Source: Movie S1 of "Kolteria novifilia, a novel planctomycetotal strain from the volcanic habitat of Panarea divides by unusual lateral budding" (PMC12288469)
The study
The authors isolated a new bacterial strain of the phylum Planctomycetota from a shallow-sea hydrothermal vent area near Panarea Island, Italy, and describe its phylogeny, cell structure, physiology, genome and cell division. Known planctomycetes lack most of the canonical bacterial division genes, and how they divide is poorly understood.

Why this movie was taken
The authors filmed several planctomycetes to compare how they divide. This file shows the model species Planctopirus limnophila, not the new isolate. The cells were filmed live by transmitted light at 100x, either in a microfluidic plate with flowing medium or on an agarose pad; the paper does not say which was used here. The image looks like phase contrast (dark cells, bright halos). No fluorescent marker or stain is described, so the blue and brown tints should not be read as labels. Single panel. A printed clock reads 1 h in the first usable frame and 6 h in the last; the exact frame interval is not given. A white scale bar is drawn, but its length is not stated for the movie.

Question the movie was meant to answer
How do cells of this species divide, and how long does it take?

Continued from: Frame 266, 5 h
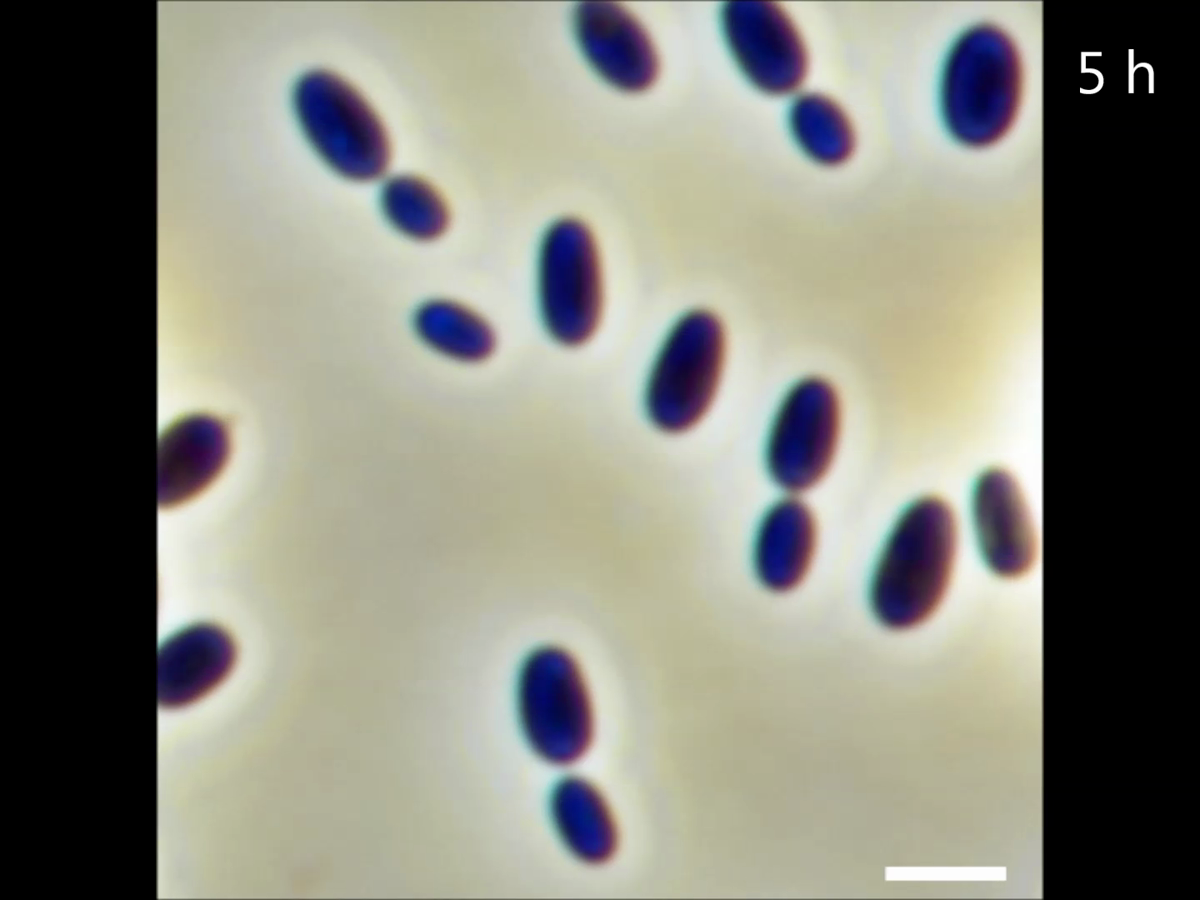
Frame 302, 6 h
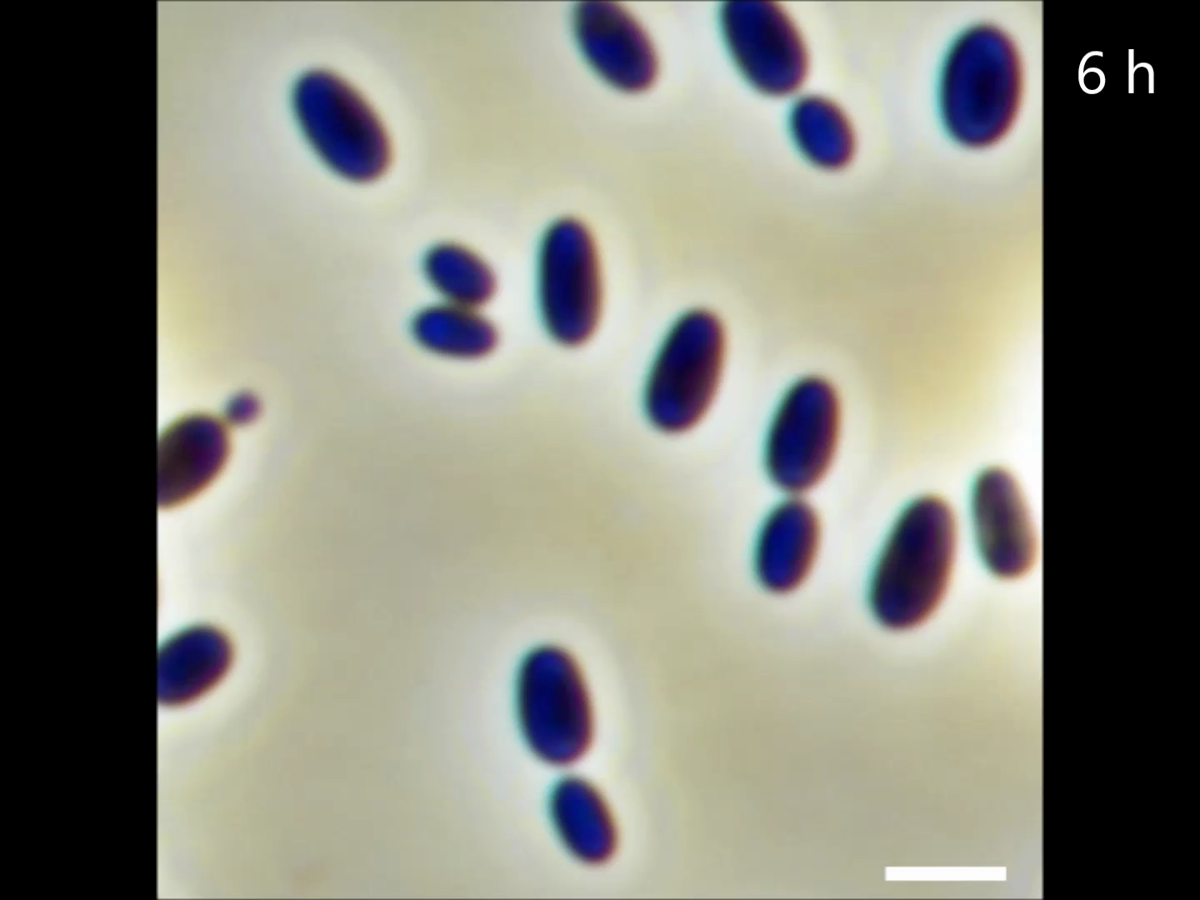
The sixth mother sheds its daughter while a seventh mother, a cell at the field's edge, begins a bud. The sixth's bud had almost stopped enlarging, then separated within a brief step, leaving the mother in place with a smooth, rounded pole. Growth therefore ends before release, and neck closure or breakage is probably the final step.

The daughter now lies against the settled free cell, which pivots slightly but stays put, as a cell tethered at one point might. The two could pass for a dividing pair, but they are not mother and bud.

The seventh mother's bud swells from a speck to a small sphere at one pole, pointing away from the others' direction, which weakens my earlier suggestion of flow alignment.

The lone and third cells still hold larger, older daughters, again separating release from size and age. The two mothers that released earlier have not rebudded, so a full mother-to-mother cycle is longer than this movie shows.

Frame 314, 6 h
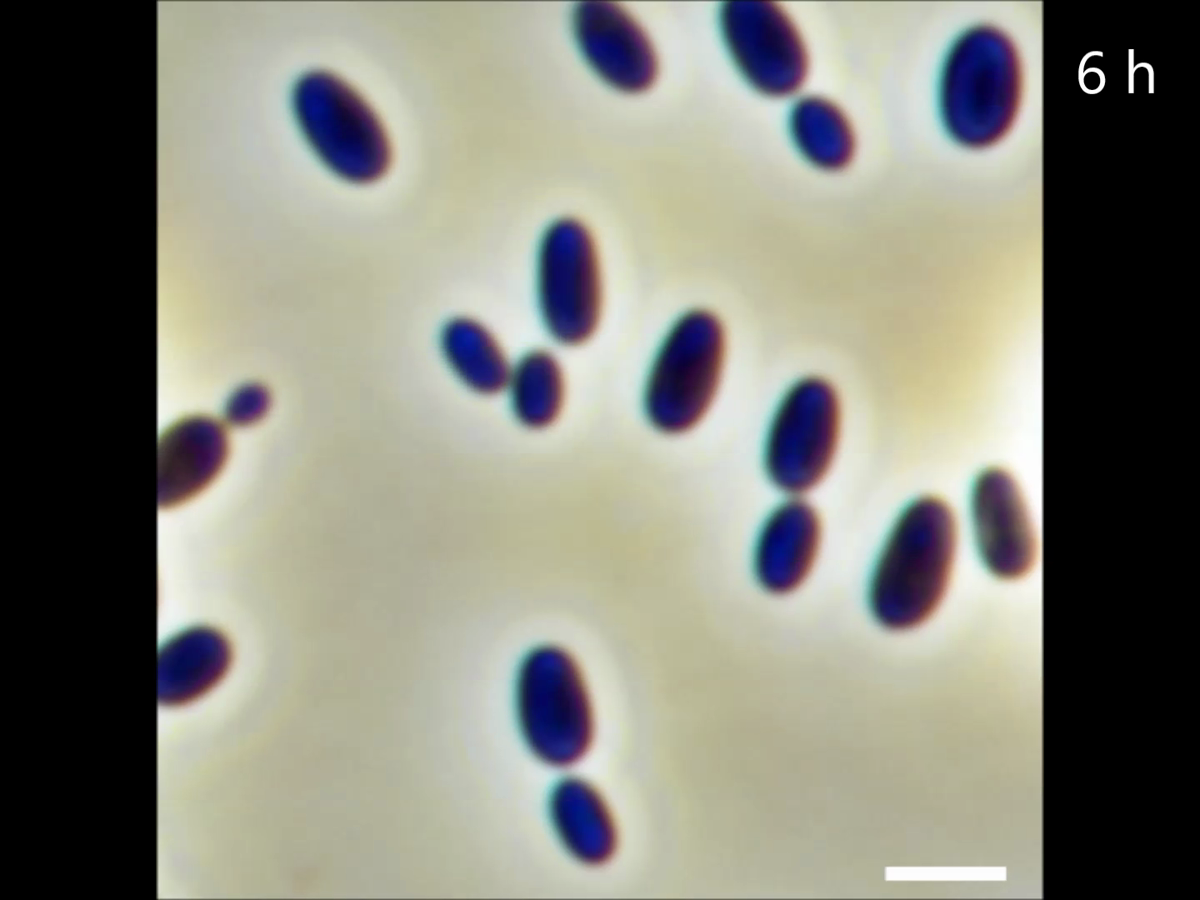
The two small free cells move as a pair while the seventh mother's bud enters its elongation phase. The larger free cell turns and shifts by nearly half its length, and the smaller swings around it to lie beside one pole of the upright mother. This weakens my earlier reading that one of them had settled: it is either loosely tethered or unattached. They stay in contact throughout, perhaps stuck by holdfast material, which joins planctomycetes into rosettes in other work. Flagella or flow could supply the force. The smaller cell could pass for a new bud on the upright mother, but it travelled there.

The seventh mother's bud lengthens from sphere to oval along the mother-bud axis, repeating the earlier sequence. The lone and third cells' daughters barely change and remain beside their mothers about four hours after appearing, against roughly two for the first releases. Time to separation therefore varies widely between mothers.

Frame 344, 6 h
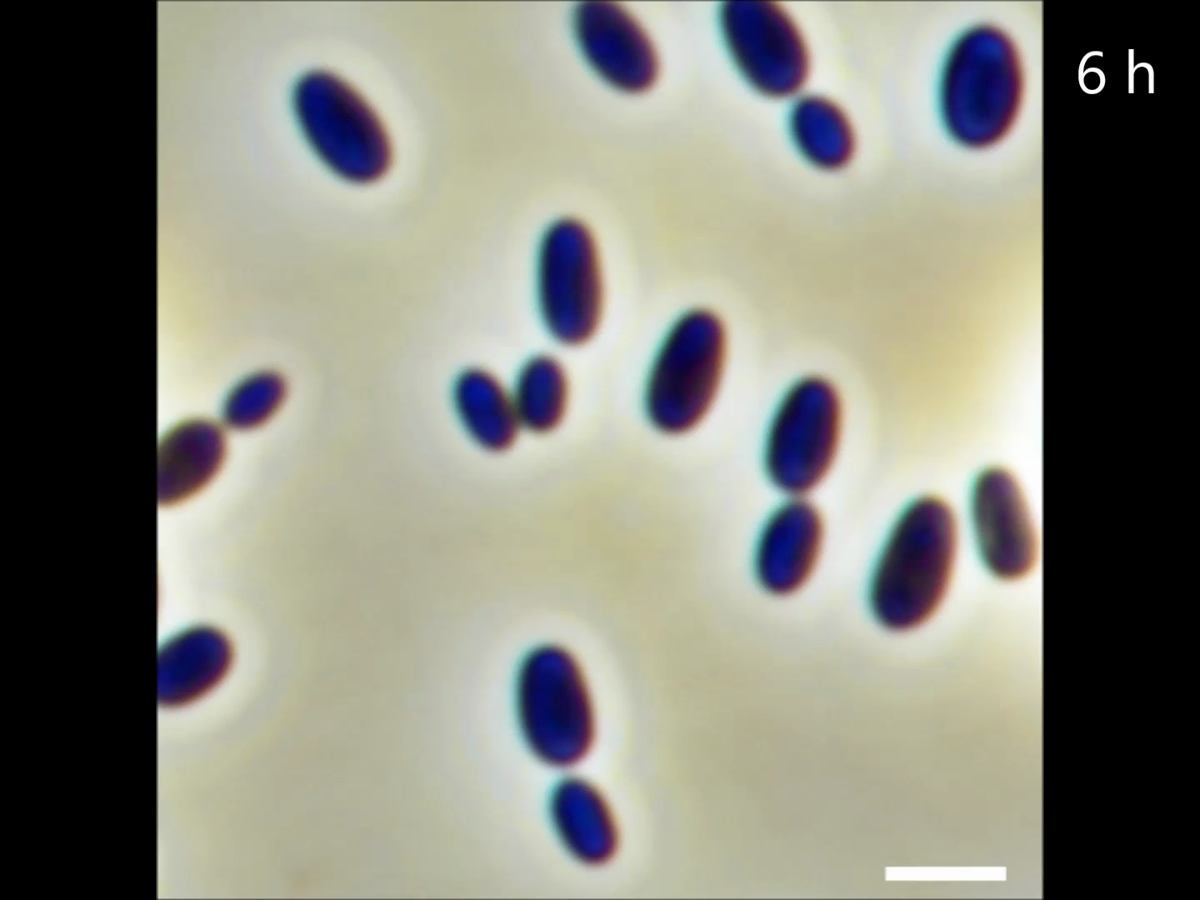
The seventh mother is now filling its bud, which grows mainly along one axis. The bud becomes about half again as long and about a third wider, roughly tripling in volume, and its base stays narrow at the same pole. Like the earlier buds, it passes from sphere to elongated daughter, so envelope growth is probably directional, though whether new material enters at the tip, base or sides cannot be seen. The field edge cuts this mother off, but her visible part narrows and loses about a tenth of its area, in line with the volume transfer in earlier mothers.

The daughters of the lone, third and fifth mothers enlarge by only a few percent and stay beside their mothers. The fifth's remains on the plateau at a smaller size than the other two, again suggesting that growth stops before release and at no fixed size. The lone and third mothers themselves keep regrowing slowly, by about 3%. No mother that has shed a daughter has rebudded.

The larger free cell swings around the smaller, and their contact slides from its pole toward its flank. That suits loose adhesion better than a budding neck; flow or flagella could drive it.

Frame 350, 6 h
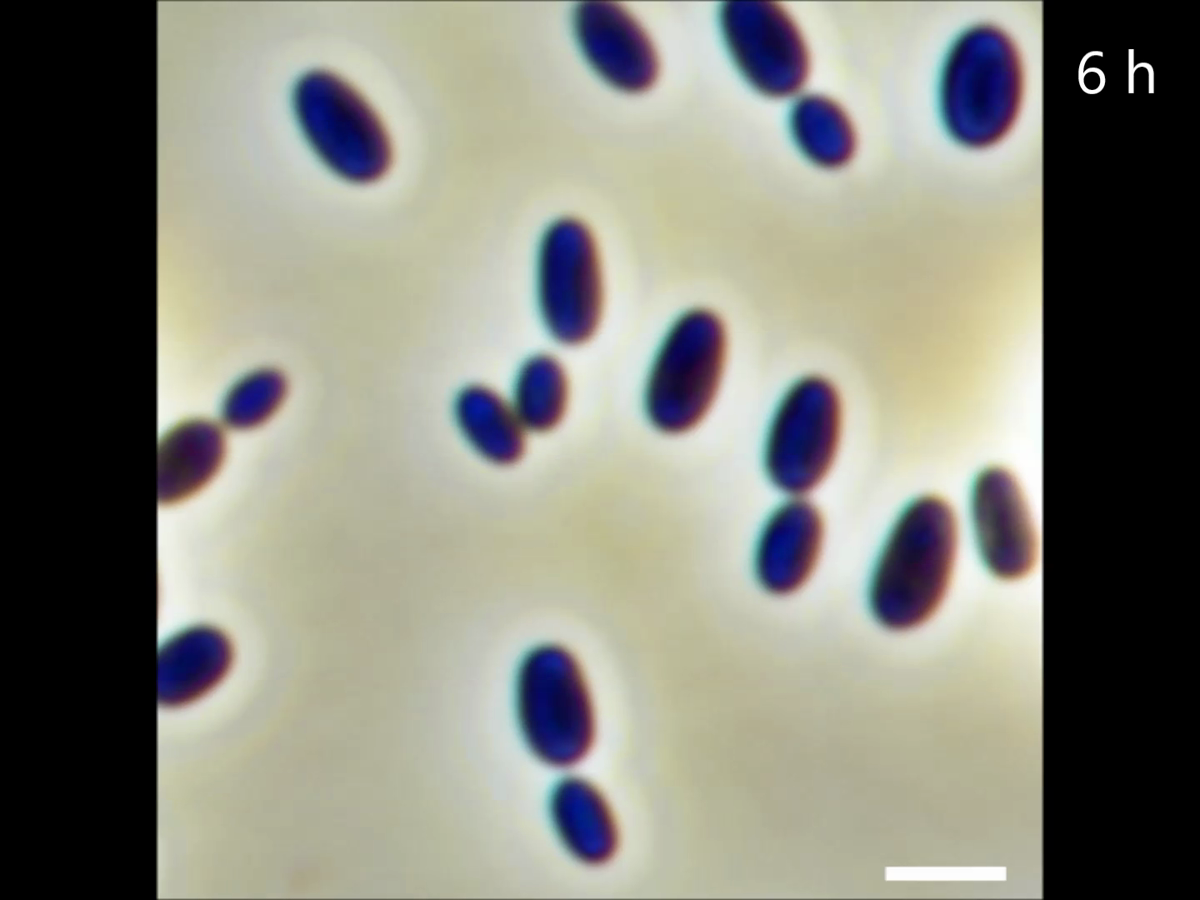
Little changes over this short interval. The seventh mother is probably still adding envelope to its bud, which looks slightly longer at the same pole with the neck still narrow, but the gain is near the limit of what can be measured. The daughters of the lone, third and fifth mothers neither enlarge nor separate, so their plateau continues. The mothers that shed daughters still show smooth poles and no new buds.

The only clear motion is in the free pair. The larger cell slides along its smaller partner and tilts further, while the smaller one keeps its place and orientation beside the upright mother's pole. A bud fixed by a neck should not slide like this, so loose surface adhesion remains the better explanation, with flow, flagella or Brownian motion supplying the push. The smaller cell may be starting to settle, but earlier stops proved temporary, and a gap still separates it from the mother, so it should not be counted as her bud.

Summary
*Planctopirus limnophila* cells multiply by polar budding: a mother stays in place and fills a smaller daughter at one pole. At 1 h about a dozen ovoid cells show no buds, and several swell by 5 to 8% before budding. By 2 h four carry small spheres on necks too thin to resolve. Through 3 to 4 h these buds lengthen into ovals, the largest reaching about three-quarters of the mother's length, while the three fully visible mothers lose about 30% of their volume. Most of the bud's volume is matched by this loss, so cytoplasm probably passes through the neck while new envelope is built around it. A fifth and sixth mother begin budding by 4 h and a seventh by 6 h, following the same order from speck to sphere to oval. Three daughters separate, two around 4 h and one around 6 h, leaving intact mothers. The daughters of the lone, third and fifth mothers nearly stop enlarging but remain beside them, while those mothers slowly regrow. Free small cells move between residents, by swimming or flow. No mother buds twice. Five residents show no bud in view; three of these grow by roughly 20 to 30%. Another, cut by the field edge, shrinks like a budding mother, so its bud may lie outside the field.

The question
The movie clearly answers how these cells divide at the level of cell shape. New cells arise as polar buds, with no mid-cell constriction in any mother; the 2 h frame shows early buds, the 4 h frame elongated ones, and the 6 h frames a mother whose daughter has left and a new bud extending. It answers timing only partly. A new image appears about every six minutes if images are evenly spaced between the clock's hourly steps. On that basis separation took about 2.0 to 2.4 h from first visible bud in three mothers, but the lone and third mothers still hold daughters almost five hours after their buds appeared. A full cycle exceeds the movie. The neck-closing machinery and chromosome transfer are not visible.

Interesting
1. Mothers grow first, then pass what they have stored to the daughter. In the lone and third pairs the mother's loss equals the bud's gain, keeping the total within about 5%; in the upright and sixth pairs it somewhat exceeds the bud's gain. Earlier work describes the same growth and shrinkage (PMC6952346). Confidence is high for the shrinkage, since unbudded neighbours grow meanwhile, and moderate for the exact balance, because volumes are estimated from outlines. A cytoplasmic fluorescent protein would test it.

2. Daughters nearly stop growing well before some of them leave, and larger, older ones may stay longest. The lone and third mothers regain almost a quarter of their volume while still holding daughters, whereas the upright mother, after release, hardly regrows. Growth arrest and release could be separately controlled, or sealed daughters may simply stick. The delay is clear, its cause unknown. Photobleaching a cytoplasmic fluorescent protein would show whether the neck is open; labelled DNA would show when the chromosome enters.

3. Two free cells stay in contact by 6 h while turning and sliding together. This could be an early step toward rosettes. The contact is clear, but adhesion is a guess. Holdfast staining, non-flagellated mutants and stopping the flow would separate adhesion, swimming and drift.

